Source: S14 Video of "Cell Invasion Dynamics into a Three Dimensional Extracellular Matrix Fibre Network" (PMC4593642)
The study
The authors build a computational model of how filopodia and whole cells enter a 3D network of extracellular matrix fibres, and compare it with live imaging of human umbilical vein endothelial cells (HUVECs) migrating into collagen I gels in microfluidic devices.

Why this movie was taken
It is one of a pair of experimental movies used to see how the gel around a filopodium moves during filopodial activity. Fluorescent beads 200 nm across (shown red) are embedded in the collagen as position markers. The cell is shown green, probably cytosolic GFP, though the caption does not name the label. Thin coloured lines appear to be bead tracks, coloured by time according to the on-screen key. Single panel, 3D confocal view with a grid. The printed clock runs from 0 to about 14 min 57 s over 22 frames (about 43 s apart if evenly spaced). Scale bar 5 µm. Gel pH and any treatment specific to this movie are not stated.

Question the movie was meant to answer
How do the beads in the surrounding gel move, relative to the filopodium, as the filopodium changes over time?

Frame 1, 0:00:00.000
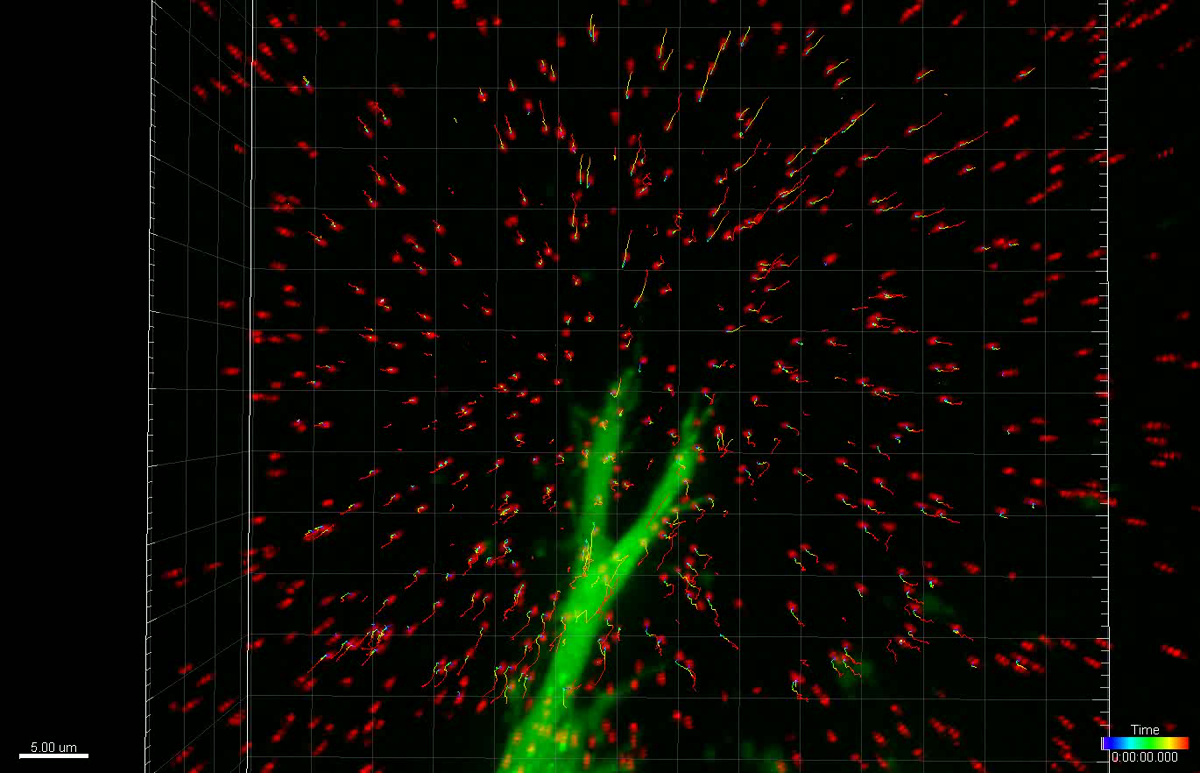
A HUVEC is extending into a collagen I gel, and the beads embedded in the gel report how the fibres around it are displaced. In endothelial cells generally, actin polymerisation pushes thin protrusions forward, integrin adhesions grip the fibres, and actomyosin contraction with rearward actin flow pulls on them. A gripped network should move toward a pulling protrusion and recoil when tension or adhesion is lost; because collagen fibres are linked, the motion can spread well beyond the contact site. The experiment asks how this movement follows filopodial activity.

At the start, the cell already has a well-established process, a stout shaft forking into two tapering branches each over 10 µm long. At a micron or more across, the branches are thicker than typical filopodia; the finer spikes near their tips and along their sides fit that name better. Both tips fade into faint extensions, so they may be probing the gel, though one frame cannot show whether they are advancing or retracting.

The tracks already span other times, so they preview motion rather than record past pulling. Beside the shaft they lead outward and toward the cell's base; ahead of the left branch, long ones lead forward, away from the cell. Most tracks fan outward across the whole field, so either gel relaxation around the cell or sample motion along the viewing axis could contribute.

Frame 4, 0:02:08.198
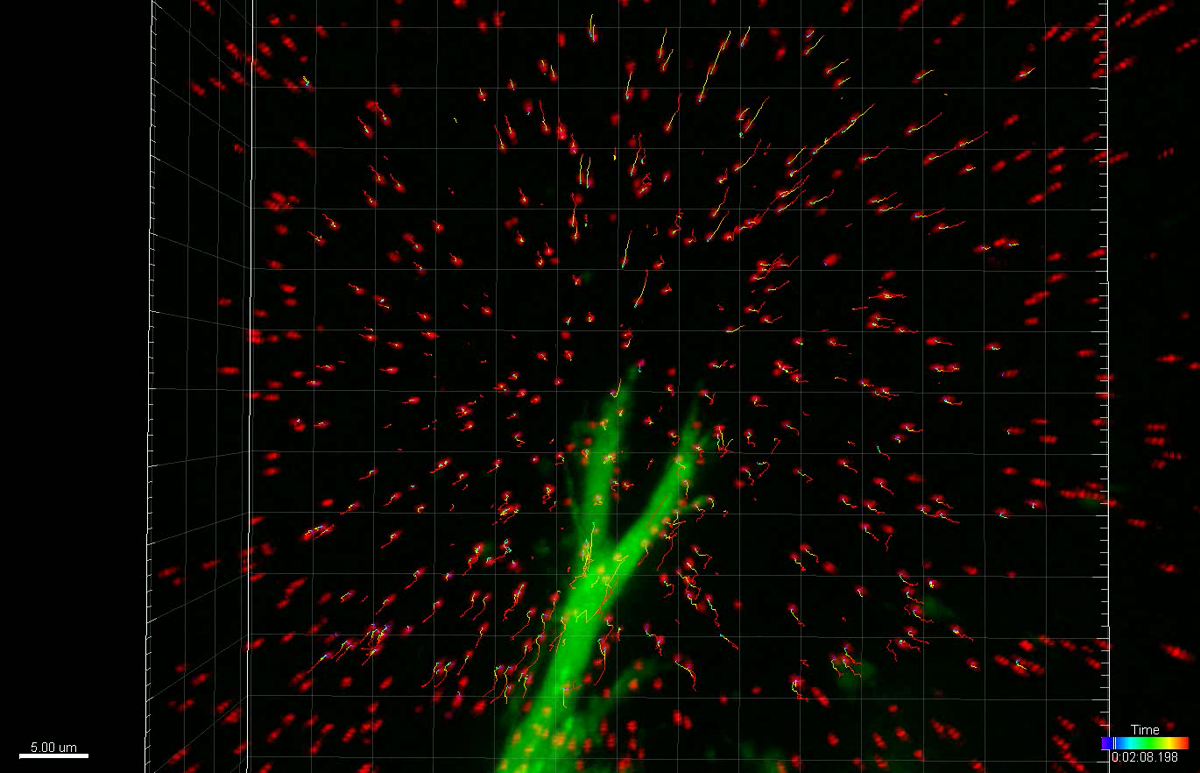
The cell is remodelling its fine protrusions while the shaft and both thick branches hold position. The faint extension ahead of the left branch, about 5 µm long, persists through about 1:25 but is no longer detectable at 2:08, and the blunt tip behind it has narrowed. This probably reflects filopodial retraction, as actin disassembly and rearward flow outpace assembly, although a process this dim could also have thinned below detection. At the right branch, the tip redraws into a slender, faint spike, and the side projections on the left branch change shape, so gain and loss occur together with little net advance.

The gel responds only slightly. Beads beside the shaft have moved by about 0.1 µm, so the outward and baseward motion their tracks predict has hardly begun. Ahead of the left branch, several beads have shifted about 0.1–0.3 µm toward the cell, including the one nearest the vanished extension. A weak pull along the left branch's axis is therefore possible, so the extension or the tip behind it may have been attached to fibres there.

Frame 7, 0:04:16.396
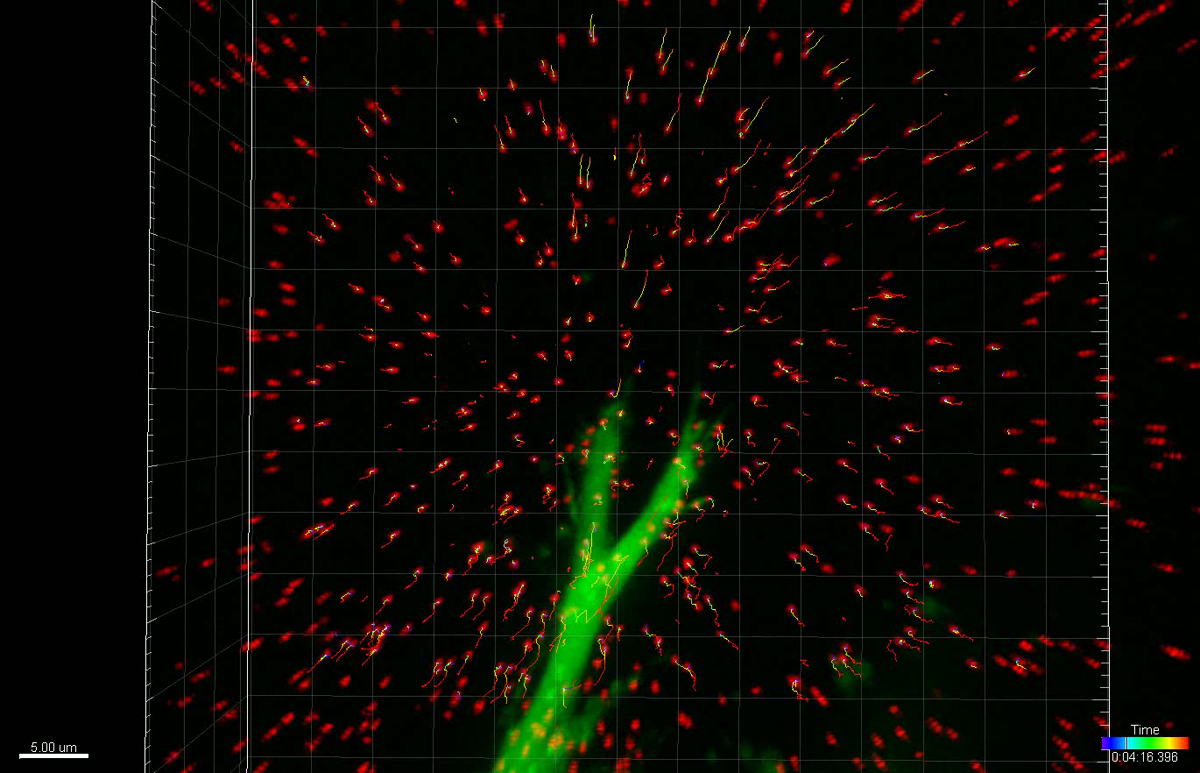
The HUVEC is withdrawing its left branch and pulling the gel ahead of it toward the cell, while the right branch keeps probing. The left branch's thick tip shortens by about 2–2.5 µm, leaving a blunter end with a faint spike. This supports the earlier suggestion of retraction, since dimming of a thin extension would not explain loss of the thicker tip. The right branch tip redraws into a fan of slender, diverging spikes, and a side process near the shaft's base also shortens. Locally differing balances of actin assembly, rearward flow and contraction probably let one shared cytoplasm do both.

The bead just ahead of the retreating left tip has now moved about 0.8 µm cellward, and a file of beads along the same axis, up to about 25 µm ahead, has moved about 0.4 µm, while many beads interspersed among them barely move. Those still beads probably lie at other depths or on fibres not linked to the branch. The retracting branch was therefore probably anchored to fibres in front of it and is loading them, by actomyosin contraction or rearward actin flow. Beads flanking the shaft have moved only about 0.2 µm.

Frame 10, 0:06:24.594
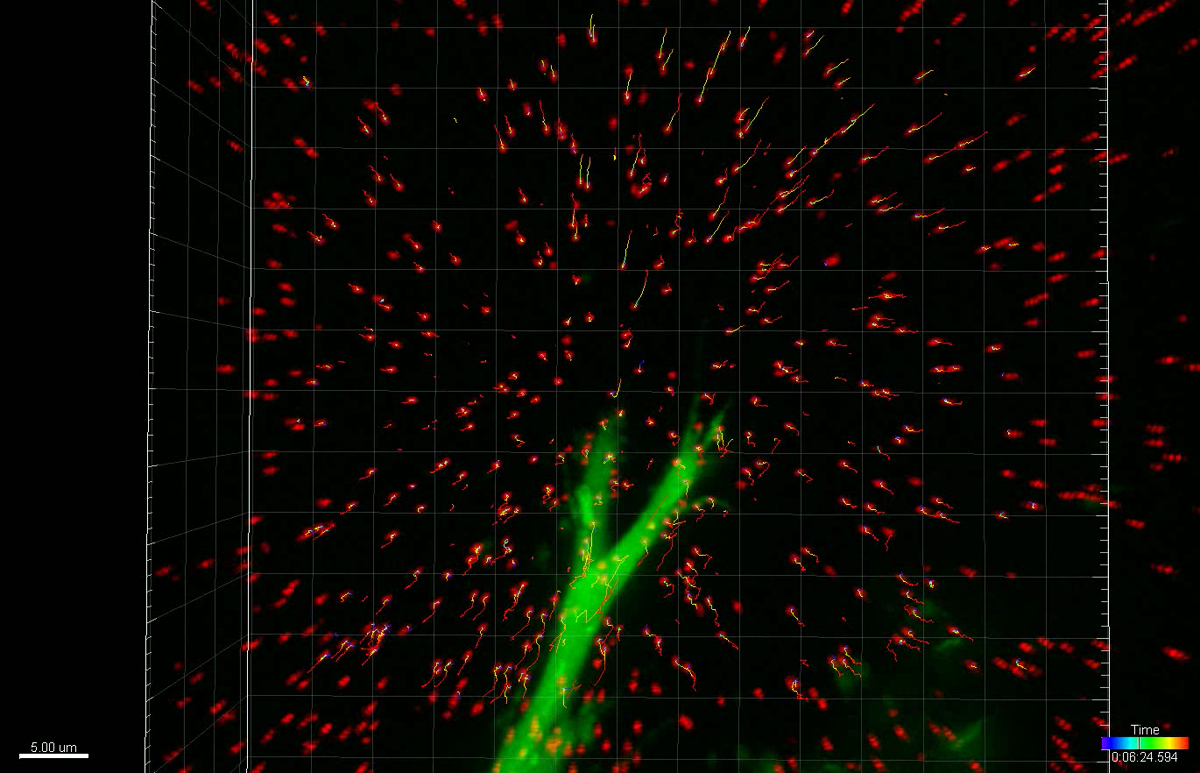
The HUVEC is shifting its exploration to the right branch while the left branch continues to lose cytoplasm. By 5:41 the right branch has sent a very thin, straight filopodium almost 10 µm into the gel, its tip advancing at roughly 2 µm per minute. At 6:24 its tip lies about 1 µm farther back, so withdrawal may have begun. Beside it, the diverging spikes sharpen into two distinct prongs, and the lower side process extends its hooked tip. Formin- or Ena/VASP-driven actin bundles probably build such spikes.

The left branch loses its fine tip spike and dims distally, then brightens abruptly just above the fork at 6:24. If the label is cytosolic, cytoplasm has probably pooled there as the branch contracts, although a new protrusion or a fold turning into view would look similar. The side process near the shaft's base has almost gone.

Beads ahead of the left branch stop moving toward the cell but stay displaced by about 0.4–0.5 µm, so the pulled fibres are probably still held under tension as the branch thins. Beads beside the new right filopodium move by little more than 0.1 µm and show no pull toward it, suggesting it slips through pores or grips only weakly.

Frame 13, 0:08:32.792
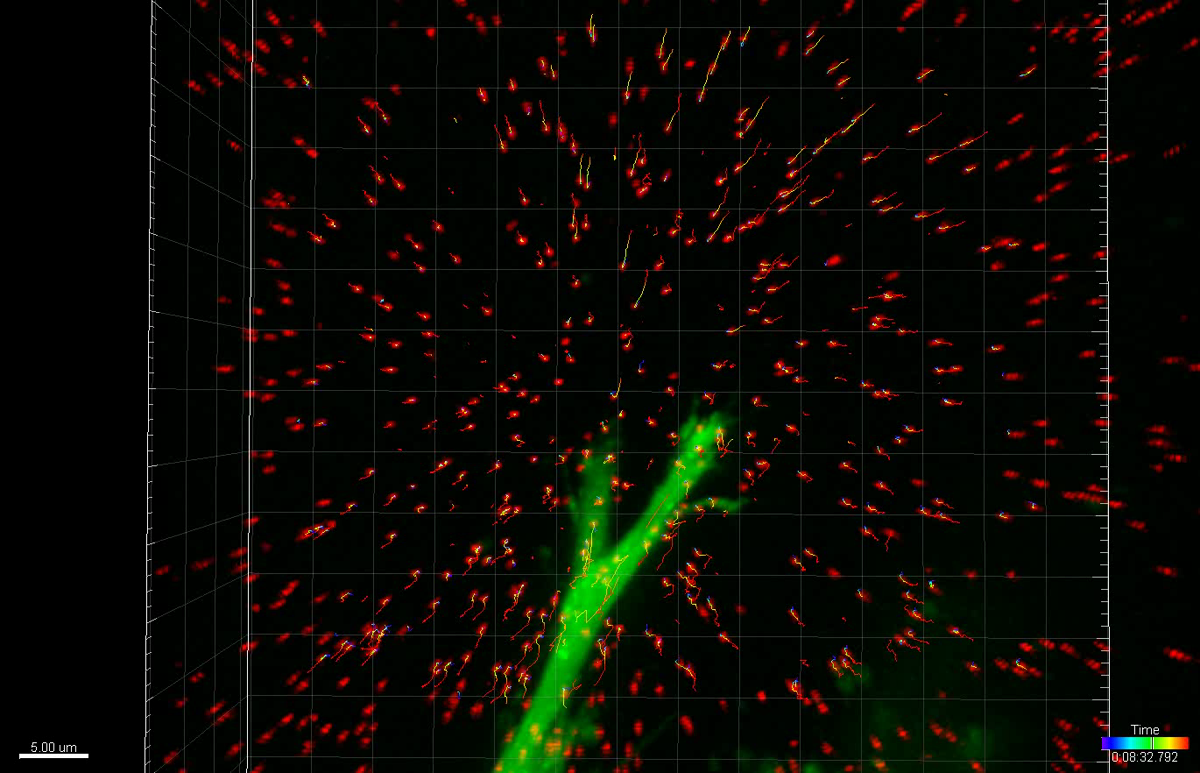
The gel ahead of the left branch is beginning to recoil as that branch keeps withdrawing. Its tip retreats by about another 2 µm and its signal falls by about a quarter, and the bright patch above the fork is gone by 7:07, making it a transient fold or pulse rather than lasting pooling. The file of beads ahead holds its cellward displacement until about 7:50, then starts to move forward, most clearly 10 µm or more from the branch. This fits a failing grip or falling contractility letting stretched fibres spring back. In endothelial sprouts, matrix beads likewise move away from retracting protrusions in a release attributed to broken cell–matrix bonds (PMC4763258).

The right branch is converting its exploratory tip into a broader, fuller end. Its long filopodium shortens by about 5 µm between 6:24 and 8:32, leaving only a stub, and the prongs shorten while label fills the tip. Cytoplasm has probably flowed forward, perhaps with branched actin spreading between the prongs, though contraction could also pool it there. Lower down, the hooked side process sends out a thin extension by 7:07, then thickens behind it, fitting a filopodium leading and cytoplasm following.

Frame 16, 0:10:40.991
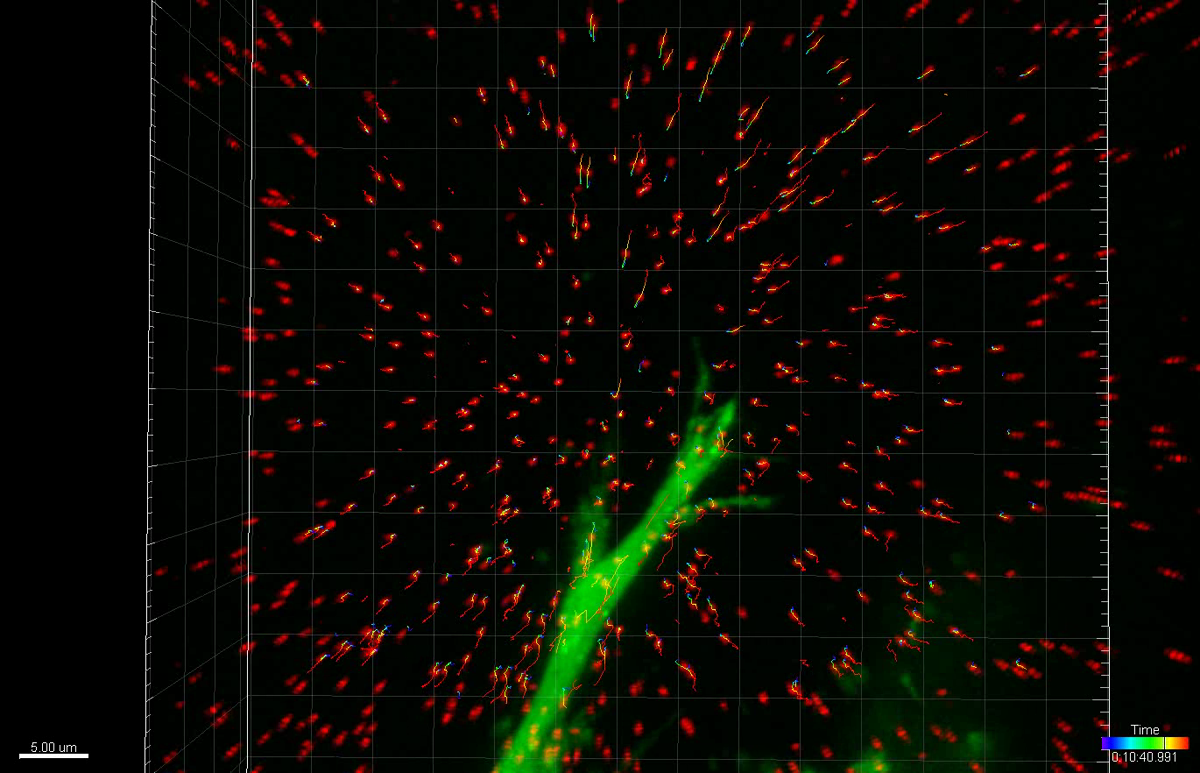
The left branch is collapsing fast, and the gel around it splits into two opposite motions. The branch shortens by over 3 µm, its largest loss so far, and its signal nearly halves. The file of beads ahead moves forward by about 0.5 µm and passes its starting position, so the fibres were probably already stretched when the recording began. A bead within the branch near the fork instead moves about 1 µm toward the base. Release ahead of a protrusion and dragging along the retraction direction beside it have both been described for endothelial sprouts (PMC4763258).

The right branch has returned to active protrusion. The stub left by its withdrawn filopodium regrows from the same inner site to about 6 µm by 10:40, at up to roughly 3 µm per minute, and now bends, perhaps steering along unseen fibres. On the outer side, a second thin filopodium about 5 µm long appears within one frame interval, between 9:58 and 10:40. The tip sharpens and advances about 1 µm, and the lower side process lengthens by about 2 µm.

Most beads near the regrowing filopodium show no clear pull, while those flanking the shaft creep about 0.2 µm toward the base.

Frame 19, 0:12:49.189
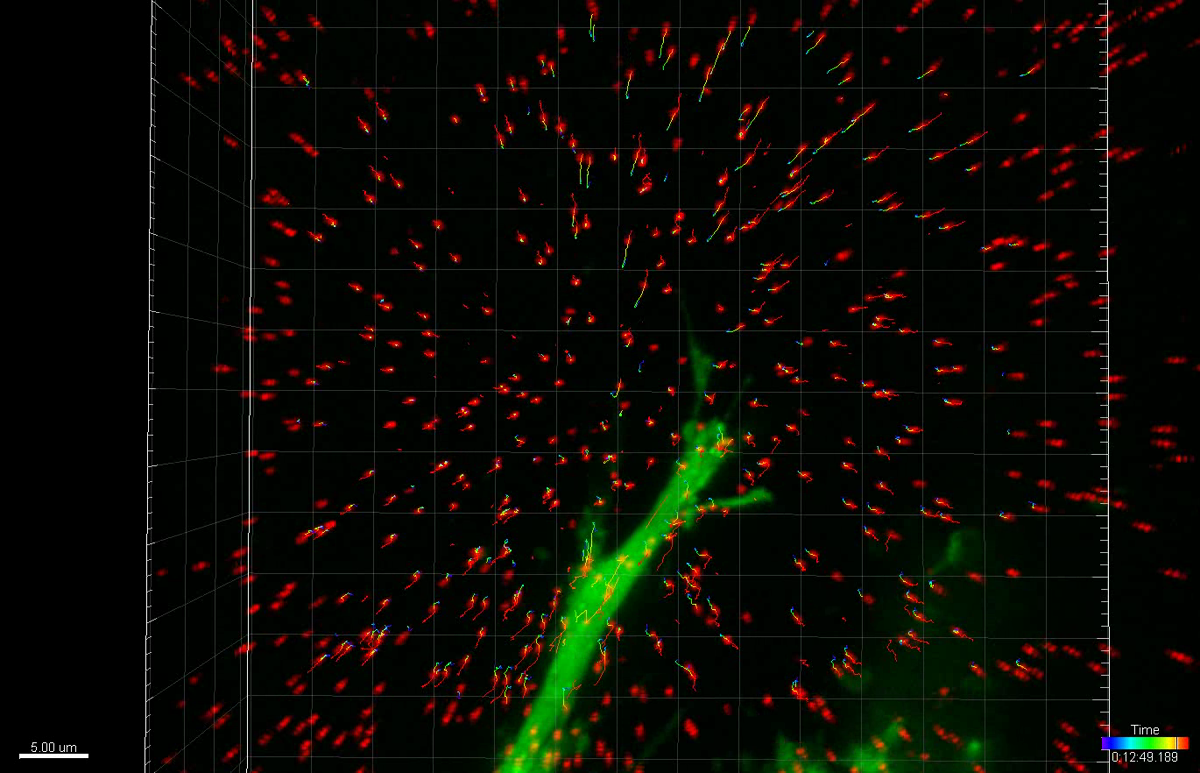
The gel ahead of the vanishing left branch recoils at its fastest, while the right branch hands its protrusion to the filopodia ahead of its thick tip. Beads along the left branch's axis move forward by nearly 0.9 µm, at up to about 0.45 µm per minute, and the bead near the fork travels about 1.5 µm more toward the base. The branch's remaining signal roughly halves again. Fibres in front and the withdrawing branch are thus separating, as expected if their mechanical link has failed. The speed is gradual for a single break, so adhesions may be letting go one after another, or the network may be relaxing slowly.

The right tip's sharp point shortens by about 2 µm and rounds into knobs by 12:06, and a bead at its base moves about 0.7 µm baseward, as if carried by the retreat. The inner filopodium grows about 2 µm by 11:23 and then more slowly; its middle swells into a small triangular widening, probably cytoplasm or branched actin filling in. The thin outer-side filopodium shortens and is gone by 12:49, while another rises from the tip's outer corner. The lower side process brightens and briefly ends in a bulb at 12:06.

Flanking beads drift another 0.2–0.3 µm outward or baseward, and other beads across the field also move outward.

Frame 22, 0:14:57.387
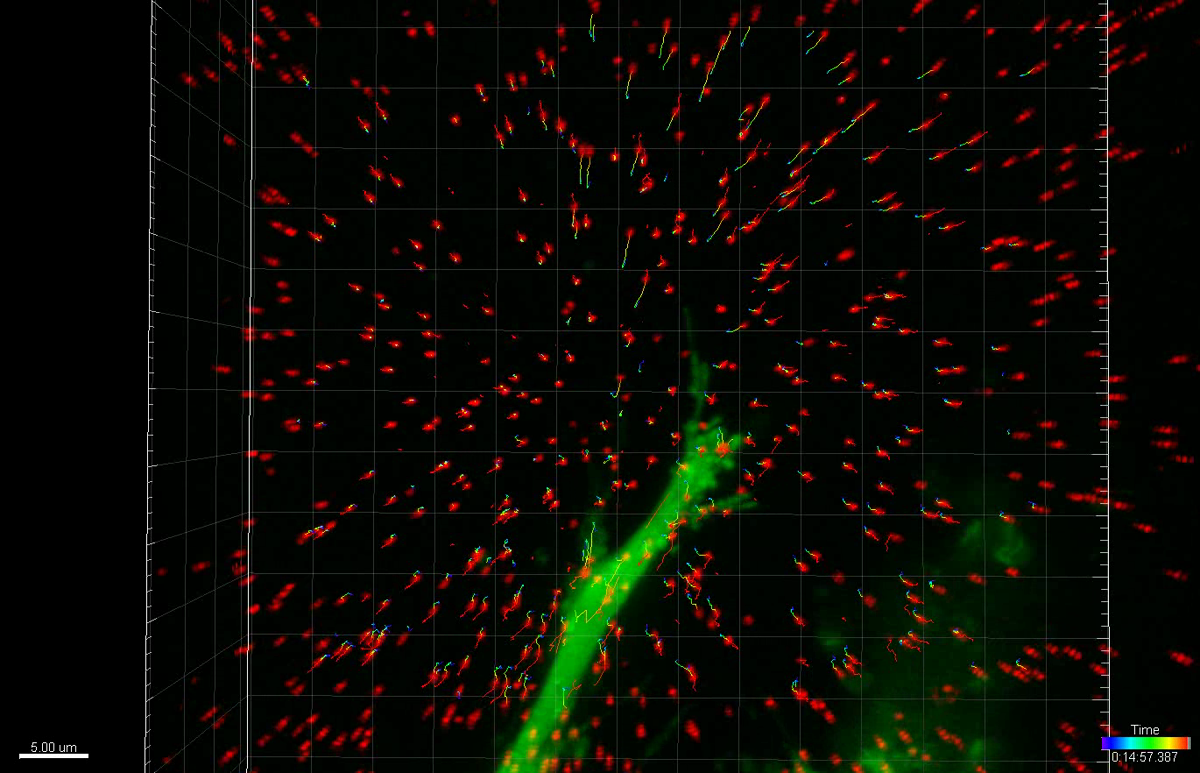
The right branch ends by splitting its leading edge into many short protrusions instead of advancing on one. A knob on the tip's inner side persists through 14:14, then gives way by 14:57 to a broader end fringed with stubby spikes, probably several small actin bundles competing in the same cytoplasm. The inner filopodium has shortened by about 1 µm and its triangular widening has slimmed, so that filling was temporary. The fainter outer filopodium is lost, and the lower side process shortens by about 1 µm and splits into two spikes. Dim, changing patches off to the side probably belong to another protrusion or cell at a different depth.

The left branch is now little more than a faint remnant, and the recoil ahead of it slows: beads on its axis move forward by about another 0.5 µm, most of it by 14:14. They finish a median of about 2.2 µm forward of their most cellward positions. Slowing as the branch finishes withdrawing fits release of stored tension. Beads flanking the shaft move about 0.2 µm farther baseward, whereas most beads beside the right tip and inner filopodium move less. Turnover of the right branch's filopodia therefore leaves little trace in the gel compared with loss of the left branch.

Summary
A HUVEC explores collagen by extending thin actin-based protrusions, filling some with cytoplasm and withdrawing others. In general, integrin adhesions and actomyosin can transmit this activity to the fibres. At 0:00 the cell has a stout shaft with two thick branches. The left branch shortens by about 2–2.5 µm by 4:16, collapses fastest between 8:32 and 10:40, and retains about 15% of its signal at 14:57. The right branch persists and gains signal. Its inner filopodium reaches almost 10 µm at 5:41, withdraws to a stub by 8:32 and regrows from the same site by 10:40. The tip ends broad and spiky. Adhesion and contractility probably decide which protrusions survive, but neither is labelled.

Gel motion follows the left branch. A file of beads along its axis, up to about 25 µm ahead, moves about 0.4 µm (at most 0.8 µm) toward the cell by 4:16, holds, then reverses from about 7:50 and recoils by a median of about 2.2 µm.

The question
Largely answered for the thick left branch: the gel ahead is pulled cellward as the tip first retracts, stays loaded while the branch thins, and springs forward as it collapses. Beads within the branch near the fork move the other way, toward the base. This resembles the pull, release and retraction-related push described in endothelial sprouts (PMC4763258), where release was attributed to broken cell–matrix bonds; adhesion failure here remains an inference. By contrast, extension, withdrawal and regrowth of the right branch's thin filopodium produce little matching bead motion, so its grip is probably weak or brief.

A second motion covers the whole field. Beads spread outward from near the middle by up to about 1 µm, including distant lateral ones, faster after about 8 min. It accounts for about two-thirds of bead motion, including most of the creep beside the shaft. General gel relaxation or sample motion along the viewing axis could produce it, and this projection cannot separate them. Uniform spreading cannot explain the pull and reversal ahead of the left branch. There is no cell-free control.

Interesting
First, the left branch is lost while its sister gains signal. They may share cytoplasm, or compete for membrane or adhesion, or simply behave independently. The loss is clear; transfer is a guess. Photoactivating GFP in the left branch would show whether its contents enter the right one.

Second, the recoil does not fade with distance over about 20 µm ahead, and many beads between the moving ones stay still. A taut fibre bundle anchored to the left branch would explain both, but a distant cell pulling from beyond the field could too. Confidence is high in the motion, moderate in release by this branch. Fibre reflection imaging with an integrin or paxillin label, and laser cutting of the branch or the fibres ahead, could separate these.

Third, a bead in the left branch moves about 2.5 µm toward the fork between 8:32 and 12:49, and one at the right tip about 1 µm baseward between 8:32 and 14:57, mostly as its point rounds up. They may be carried by retracting membrane, or taken up. Confidence is moderate, because each crowds against neighbours late on. Membrane labelling would help. Meanwhile a dim glow grows beside the shaft from about 4 min; whether another process there adds to the flanking drift is unknown.

